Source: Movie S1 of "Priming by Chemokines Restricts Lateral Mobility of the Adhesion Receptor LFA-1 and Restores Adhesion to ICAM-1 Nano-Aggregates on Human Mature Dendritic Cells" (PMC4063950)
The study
The authors use single-molecule fluorescence tracking to study how the adhesion receptor LFA-1, a leukocyte integrin, behaves in the membrane of living human monocytes and mature dendritic cells made from blood monocytes, and how chemokine and ligand affect this.

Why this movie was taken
It is a representative raw recording of the single dye tracking used throughout the study. It shows one human mature dendritic cell attached to poly-L-lysine-coated glass at 37°C. The caption mentions no chemokine or ligand, so the cell is presumably resting. LFA-1 is labelled very sparsely with the antibody TS2/4, which binds whatever the receptor's conformation, carrying the red dye ATTO647N; individual fluorescent spots are labelled LFA-1 molecules. Illumination is oblique, slightly above the glass-cell interface. The caption says the background at the centre corresponds to the nucleus. Single grey-scale panel, 39×33 µm, 10 frames per second, 200 frames (about 20 s). No clock or scale bar is visible in the frames supplied.

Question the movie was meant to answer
How do individual LFA-1 molecules behave over time on the membrane of a mature dendritic cell?

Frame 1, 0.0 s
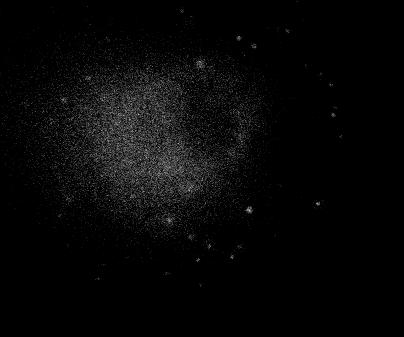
A mature dendritic cell sits on poly-L-lysine, a charged coating that holds it without engaging integrins through a specific ligand. Its plasma membrane carries LFA-1 (αLβ2), which leukocytes use to grip ICAM-1 on other cells. From other work, LFA-1 switches between bent, low-affinity and extended, higher-affinity shapes, and the talin-bound β2 tail can attach to actin. In dendritic cells grown from monocytes it is mostly inactive and spread at random until the chemokine CCL21 restores adhesion (PMC4758637). An unattached receptor should wander through the membrane, whereas one held by the cytoskeleton should slow or stop. TS2/4 labels all conformations, so mobility, rather than the label itself, must hint at a receptor's state.

With no chemokine or ligand mentioned, the cell is presumably at rest. About twenty labelled LFA-1 molecules stand out as separate spots, mostly around the cell's periphery, where the cell is probably thin and its membrane lies close to the glass. They are a tiny sample of the receptor pool, so their spacing does not reveal whether LFA-1 clusters. The caption assigns the central haze to the nucleus, yet the haze partly wraps a dark oval body several micrometres across with a faint rim. That body could instead be the nucleus, or a vacuole; nothing here marks either. The haze hides faint spots, so their scarcity there need not mean LFA-1 is absent. Differences in spot brightness may reflect focus, dye number or movement during exposure. One frame cannot separate mobile from anchored receptors.

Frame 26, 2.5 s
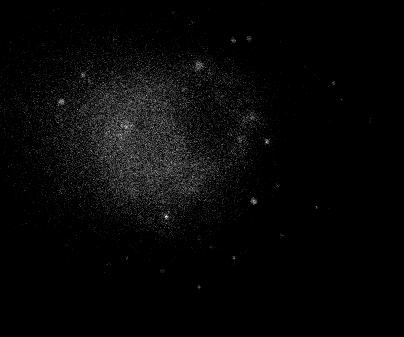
LFA-1 molecules in this resting membrane differ in mobility: some barely move while others drift. At the cell's upper edge, two neighbouring receptors shift roughly half to one micrometre in 2.5 s in different directions, which argues against whole-cell or stage drift. On the right, another ends about 1 µm from its start, though it dims partway, so its identity is probable rather than certain. One near the lower border of the nuclear haze moves about half a micrometre by 2.2 s, then partly returns. By contrast, a receptor beneath the haze lights up by 0.5 s and flickers in one place, within about 0.1 µm, for the next 2 s. Its detection shows that labelled LFA-1 is probably present in this region too, where background had obscured it.

The slow receptors could be linked to actin, corralled by the cortical skeleton or stuck to the charged coating; these frames cannot choose between them. Spots brighten, dim and vanish, most noticeably among the lower peripheral receptors, probably through blinking, bleaching, rapid movement or small changes in membrane height. A disappearance therefore need not mean that the cell internalised LFA-1, and receptors that reappear after a gap cannot be matched with certainty.

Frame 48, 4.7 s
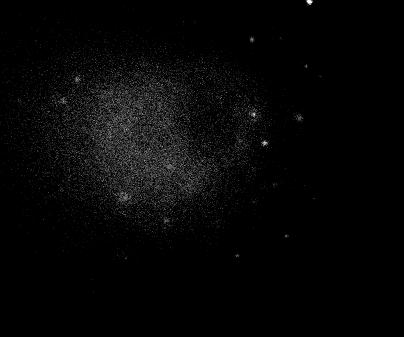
LFA-1 mobility differs even between receptors a few micrometres apart. Near the left margin, one LFA-1 wanders about 1.4 µm from its position at 2.5 s by 4.3 s, then turns back, so by 4.7 s its net displacement is only about 0.9 µm. Its neighbour stays within about 0.2 µm. The reversal suggests random diffusion rather than directed transport, and the contrast suggests control by each receptor's own attachments or its immediate surroundings. A receptor on the right side of the cell moves little, probably tethered, confined or stuck to the coating.

The labelled sample turns over too. The receptor held beneath the nuclear haze is last seen at about 2.9 s, and another appears elsewhere under the haze by 3.9 s and stays put. At the upper edge, one of the paired receptors is distinct at 4.3 s but absent at 4.7 s, while still bright when last seen, consistent with a single dye blinking or bleaching. An unusually bright spot near the upper-right field edge by 4.0 s may carry several dyes; its appearance does not establish LFA-1 clustering.

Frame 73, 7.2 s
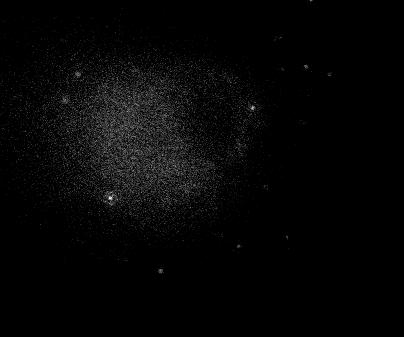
The resting dendritic cell still carries LFA-1 in several mobility states. At the left margin, the wandering receptor travels about 1 µm toward its neighbour by 5.5 s, then reverses and ends about 0.6 µm beyond its starting point, as expected for random diffusion. The neighbour again stays within about 0.25 µm, so its confinement persists. Two spots at the upper right are stiller still, each within about 0.1 µm from 5.2 s, close to what localisation error alone would give. They exclude stage drift, but could be receptors held at the membrane or dye stuck to the coating.

LFA-1 at the lower-left border of the nuclear haze barely moves between 4.7 and 5.1 s, shifts about 1 µm by 6.0 s, then slows. This could reflect transient release from a cortical constraint, but diffusion alone can produce such a run. It also brightens and gains a ring, probably a change of focus or height rather than clustering. A right-side receptor creeps about 0.6 µm in one direction; slow actin flow could carry it, though so short a track cannot prove this.

The lower-border receptor is lost by 7.1 s. The spot beyond it was already there at 5.1 s, so it did not jump outward.

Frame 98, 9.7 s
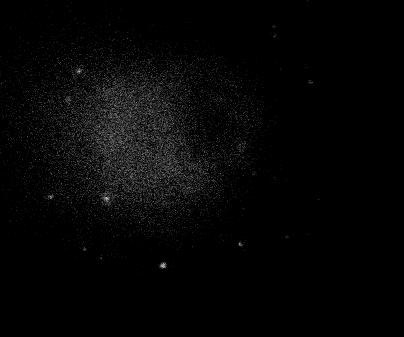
The LFA-1 that can still be followed is mostly slow or held over this interval. At the left margin, both receptors stay within about half a micrometre: the one that earlier made excursions of 1 µm or more now shuffles back and forth, while its neighbour creeps about 0.4 µm inward. Receptors diffusing at 0.1 µm²/s would typically cover about 1 µm in 2.5 s, so temporary corralling by cortical actin is possible, though chance could also produce the wanderer's pause. LFA-1 at the lower-left nuclear border also stays local after its earlier run, and its ring fades, which fits a change of focus.

An upper-right spot stays within about 0.1 µm throughout, and a receptor nearer the lower right makes only brief excursions of about half a micrometre. At the lower edge, LFA-1 is still until it fades at 7.7 s. After a dark gap of about 0.6 s, a spot several times brighter lights up about 0.7 µm nearer the nucleus. The first receptor may have moved while its dye was dark, but the brightness jump makes a second labelled receptor at least as likely. The bright right-side receptor vanishes by 7.6 s, consistent with bleaching or blinking.

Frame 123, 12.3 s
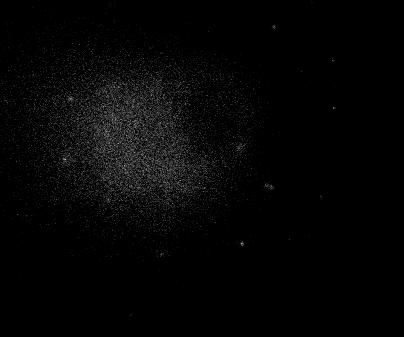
Individual LFA-1 receptors in the resting dendritic cell still alternate between roaming and lingering. The wandering receptor at the left margin, nearly local in the previous interval, moves about 1 µm by 11.1 s, then stays within about 0.2 µm until it is lost by 12.3 s. Temporary corralling by cortical actin would give this pattern, but so could chance. Its neighbour remains within about 0.3 µm, as does LFA-1 near the lower right, so over these seconds they are tethered, confined or stuck to the coating.

At the lower edge, the bright LFA-1 spot moves about 0.9 µm along the cell border by 11.5 s, mostly in two short bouts. It also brightens markedly, peaking near 11.4 s, then fades within about half a second and is gone by 12.0 s. A change in height or focus, or more than one dye, could explain the brightening; the abrupt end fits bleaching, though detachment is not excluded. A faint spot over 1 µm away at 12.3 s cannot be assigned to it. LFA-1 at the lower-left nuclear border dims sharply between 10.6 and 11.1 s, yet a weak signal persists in place. That probably reflects bleaching of one of several dyes, or a height change, rather than departure. A labelled receptor is distinct at the left by 11.9 s and holds its position.

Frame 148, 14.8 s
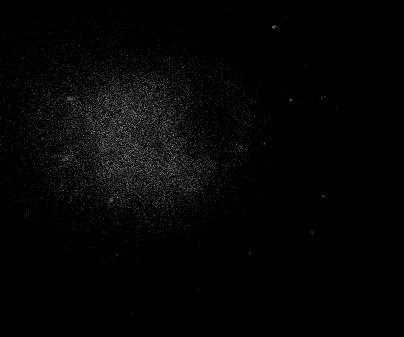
LFA-1 can switch from held to mobile in this resting dendritic cell. The lower-right receptor stays within about 0.1 µm until 13.1 s, moves about 0.5 µm by 13.5 s, slows, then moves again, ending about 1.2 µm away and farther from the nucleus. The upper-right spot stays within about 0.1 µm throughout, ruling out stage drift. Release from cortical actin or a membrane corral would explain the switch, as would detachment from the coating. The spot dims as it starts moving and again on its second move, perhaps through motion blur or a height change, so replacement by a nearby receptor cannot be fully excluded.

Two receptors left of the nucleus hold their positions, while the one at its lower-left border shifts only about 0.3 µm. On the right, LFA-1 fades by about 13.1 s; a spot appears within about 0.5 µm at 14.0 s, then is lost again, suggesting dye blinking. Other labelled receptors become detectable there from 14.0 s.

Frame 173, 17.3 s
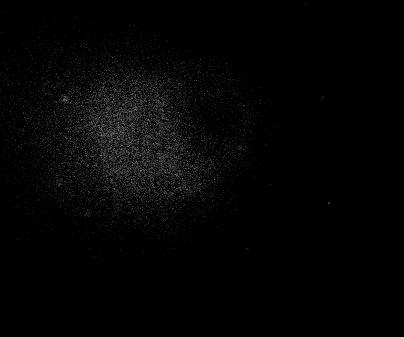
LFA-1 in the resting dendritic cell continues to switch between lingering and moving. The lower-right receptor that moved outward in the previous interval lingers there, dim, until about 16.3 s, then by 16.9 s is about 0.6 µm back toward where it began. Such a return fits undirected diffusion or loose confinement better than transport outward, though the signal is weak during the step. The upper receptor left of the nucleus, held in the previous interval, creeps about 0.4 µm away from the nucleus. Its outward path does not fit the inward actin flow usual near cell edges; slow diffusion or a shifting cortical tether could explain it. On the right, one receptor at the cell's far side stays within about 0.15 µm, while one lower down stays local until 16.5 s, then moves nearly 1 µm in 0.8 s. It is faint at 15.6 s, so its identity is probable rather than certain.

The labelled sample shrinks. The immobile upper-right spot disappears between 15.6 and 16.1 s while still bright, as expected for dye bleaching or blinking rather than escape. The receptor at the lower-left nuclear border drifts about 0.5 µm and is lost by 16.5 s. A faint neighbour farther out was already present at 16.1 s, so it is a separate LFA-1.

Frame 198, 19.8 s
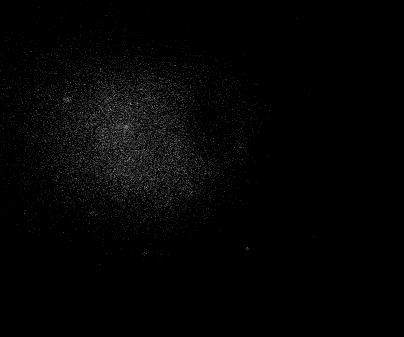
LFA-1 ends the recording mostly held or slow. The receptor at the upper left of the nucleus, which crept outward in the previous interval, now stays within about 0.3 µm. Two receptors toward the lower right also shift no more than about 0.3 µm while their brightness fluctuates strongly, so this dimming is unlikely to reflect lateral escape. One left of the nucleus stays within about 0.4 µm, then is lost by 19.0 s.

Beneath the nuclear haze, a weak spot flickers from about 18 s and strengthens from 19.3 s. It lies within about 0.1 µm of the place where a receptor was held from 0.5 to 2.9 s, after some 15 s with no clear signal there. A receptor held in one place whose dye stayed dark would explain this; so would a second labelled receptor caught at the same site, or a fluorescent granule inside the cell. A bright spot at the far right appears only at 17.7 s, too briefly to track.

Over 20 s, this movie supports mixed, changeable LFA-1 mobility in a presumably resting cell. It cannot tell cytoskeletal anchoring from membrane corralling or sticking to the coating, nor reveal receptor conformation.

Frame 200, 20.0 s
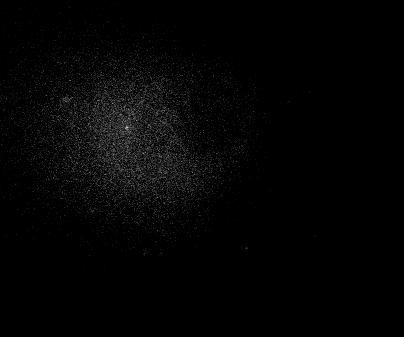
LFA-1 shows no resolvable change in mobility over this last 0.2 s. The receptors still visible at the upper left of the nucleus, beneath the nuclear haze and toward the lower right each stay within about 0.15 µm. A receptor diffusing at 0.1 µm²/s would typically cover only about 0.3 µm in this time, so such small steps cannot by themselves show that these molecules are held.

The receptor beneath the haze is faint at 19.9 s and stands out sharply at 20.0 s in nearly the same place. This modestly supports the earlier reading of a blinking dye on a confined receptor, though noise contributes and a second molecule remains possible. Only a handful of labelled LFA-1 molecules remain distinct, against about twenty at the start. Bleaching probably explains most of that decline, so it is not evidence that the cell has removed LFA-1 from its surface.

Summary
LFA-1 is the integrin that leukocytes use to grip ICAM-1. From other work, its mobility depends partly on whether talin and the actin cortex hold it, and on dendritic cells it is mostly inactive until CCL21 restores adhesion (PMC4758637). In this mature dendritic cell, presumably resting, sparsely labelled LFA-1 shows mixed mobility throughout. At 0.0 s about twenty receptors are distinct, mostly at the periphery. Between 2.5 and 4.7 s a receptor at the left margin wanders about 1.4 µm and turns back, while its neighbour stays within about 0.2 µm. The wanderer lingers from 7.2 to 9.7 s, roams about 1 µm by 11.1 s, then slows and is lost by 12.3 s. Two upper-right spots stay within about 0.1 µm for roughly ten seconds each. A lower-right receptor probably switches the other way, staying still until 13.1 s, ending about 1.2 µm away by 14.8 s and partly returning by 16.9 s. From 17.3 s the receptors that can be followed are mostly slow. Only a handful remain distinct at 20.0 s, probably through dye bleaching rather than receptor loss. The cell itself does not visibly move or reshape.

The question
The movie answers the question partly. Individual LFA-1 molecules on this dendritic cell differ in mobility, and some appear to change over seconds. Rough estimates from 65 tracks run from undetectable motion to about 0.14 µm²/s, with a median near 0.02 µm²/s and about a third below 0.01 µm²/s. On monocyte-line cells with the same label, others found an average of 0.04 µm²/s and about 22% immobile (PMC4751618); the analyses differ, so this is only an order-of-magnitude match. The left-margin pair (2.5–7.2 s) shows the difference between neighbours best; the lower-right receptor (13.1–14.8 s) shows the likeliest switch. Spots that stay put while others move exclude stage drift. Tracks are short, blinking makes some identities uncertain, and chance diffusion could mimic some of the switching. TS2/4 does not report conformation, so slow receptors cannot be called active, and one cell cannot show how chemokine or ligand changes the behaviour.

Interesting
1. A probable hold-then-move switch at the lower right (13.1–14.8 s), with a partial return by 16.9 s, could mean release from cortical actin, escape from a membrane corral or detachment from the coating. I am moderately sure of the motion, but unsure of the cause. Longer tracks with and without actin disruption or talin depletion, and on a non-sticky surface, would test it.

2. A spot beneath the nuclear haze is held at 0.5–2.9 s, and one lights up within about 0.1 µm of the same place from about 18 s. I am confident of the coincidence, but not of its meaning: one anchored receptor with a long-dark dye, a site that captures receptors, or an intracellular granule. Two-colour sparse labelling, with unlabelled cells as a control, would separate these.

3. The wanderer's left-margin neighbour creeps about 0.6 µm inward by about 12 s, then about 0.4 µm outward by 17.3 s, and never goes dark in 20 s. The reversal argues against one steady inward actin flow; a slowly shifting tether or slow diffusion is possible. Its steady light suggests several dyes, so it may not be a single receptor. My confidence in the motion is good and in the cause low. Simultaneous actin speckle imaging and counting of bleaching steps would help.

